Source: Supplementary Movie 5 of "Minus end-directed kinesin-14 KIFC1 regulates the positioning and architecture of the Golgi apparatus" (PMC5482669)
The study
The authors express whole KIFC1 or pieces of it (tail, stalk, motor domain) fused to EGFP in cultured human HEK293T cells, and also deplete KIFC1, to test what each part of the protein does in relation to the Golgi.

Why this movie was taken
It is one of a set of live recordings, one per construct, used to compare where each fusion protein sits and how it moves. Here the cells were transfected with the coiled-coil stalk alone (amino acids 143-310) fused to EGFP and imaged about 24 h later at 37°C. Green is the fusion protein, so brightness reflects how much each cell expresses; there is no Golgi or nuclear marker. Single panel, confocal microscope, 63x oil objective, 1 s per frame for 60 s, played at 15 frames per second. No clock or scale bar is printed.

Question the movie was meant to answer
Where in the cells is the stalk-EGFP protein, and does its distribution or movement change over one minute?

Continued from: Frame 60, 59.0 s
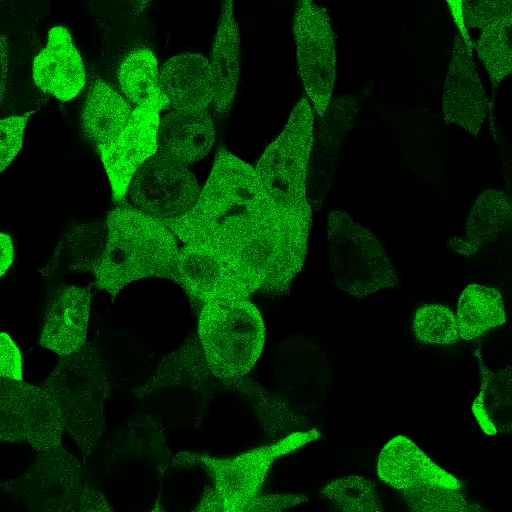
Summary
These HEK293T cells make the coiled-coil stalk of KIFC1 without the motor that walks toward microtubule minus ends or the tail that supplies a second microtubule-binding site. The stalk may still pair into dimers, but from 0 to 59 s it behaves like a soluble pool. It fills cell bodies and processes at a different level in each cell, and no moving puncta, tracks or juxtanuclear ribbon appear.

Several probable nuclei stay dimmer than their cytoplasm, most clearly in the round cell below the central cluster, where the brightest part of the rim keeps nearly twice the signal of the interior throughout. The nuclear envelope probably maintains that difference. The large pockets that exclude the stalk keep their size, shape and place. Those in the tapered cell lie inside a faint oval present throughout and are probably nucleoli; those in the large central cell could be nucleoli or vacuoles. Fine detail sharpens in every cell at once at 15, 30 and 45 s, which is video encoding. The clearest internal movement found belongs to a stalk-free hole in the brightest upper cell, which shifts by about its own diameter between 46 and 55 s.

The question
The stalk-EGFP is mainly diffuse in the cytoplasm, with partial, variable signal in probable nuclei, and its overall distribution does not visibly change in one minute. The frames at 0, 9, 25, 38 and 59 s show this. In the paper's companion recordings, whole KIFC1 lights up nuclei and star-shaped fibre arrays, and the tail alone is concentrated in nuclei, so comparable imaging can reveal such targeting; the stalk shows neither. The movie answers the question clearly for large-scale distribution and directed transport of bright structures, but only partly overall. Without a Golgi marker, a small Golgi-bound fraction could be hidden under the soluble pool. Steady brightness also cannot show how fast molecules diffuse or exchange. The pattern is consistent with the stalk being insufficient for strong targeting. The tail carries a nuclear localization signal (PMC6534603), but this movie alone cannot show which missing domain would restore each location.

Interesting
First, probable nuclei exclude the stalk to different degrees in neighbouring cells, from about 60% of cytoplasmic signal in the oval low in the cluster to almost 90% in the tapered cell. Different dimerization, pore passage or time since mitosis could explain this. I am fairly confident of the difference, not its cause; a DNA marker, nuclear photobleaching and a monomeric stalk mutant would test it.

Second, the dim round cell above the gap holds a lobed stalk-poor cluster with no nuclear step around it, and keeps it for the whole minute. Condensed chromosomes in early mitosis are the likeliest reading; the stalk then marks no spindle or asters there. Confidence is moderate, because no DNA is labelled and the cluster barely moves; a DNA and tubulin label would test it.

Third, the hooked streak in the cell beside the unlabelled gap persists from 0 to 59 s at nearly twice its cell's signal. It could be cytoplasm in a nuclear fold, or stalk held at a membrane. I am confident that it persists, but not that the stalk binds there. Nuclear-envelope and Golgi markers, optical stacks and local photobleaching would help separate these.

Fourth, the moving hole is probably a vesicle or vacuole that displaces soluble stalk and is refilled behind. I am confident of the displacement from 46 to 55 s, less so that an earlier appearance and fading nearby, from about 10 to 28 s, is the same organelle. A membrane dye and longer imaging would show what it is and what carries it.

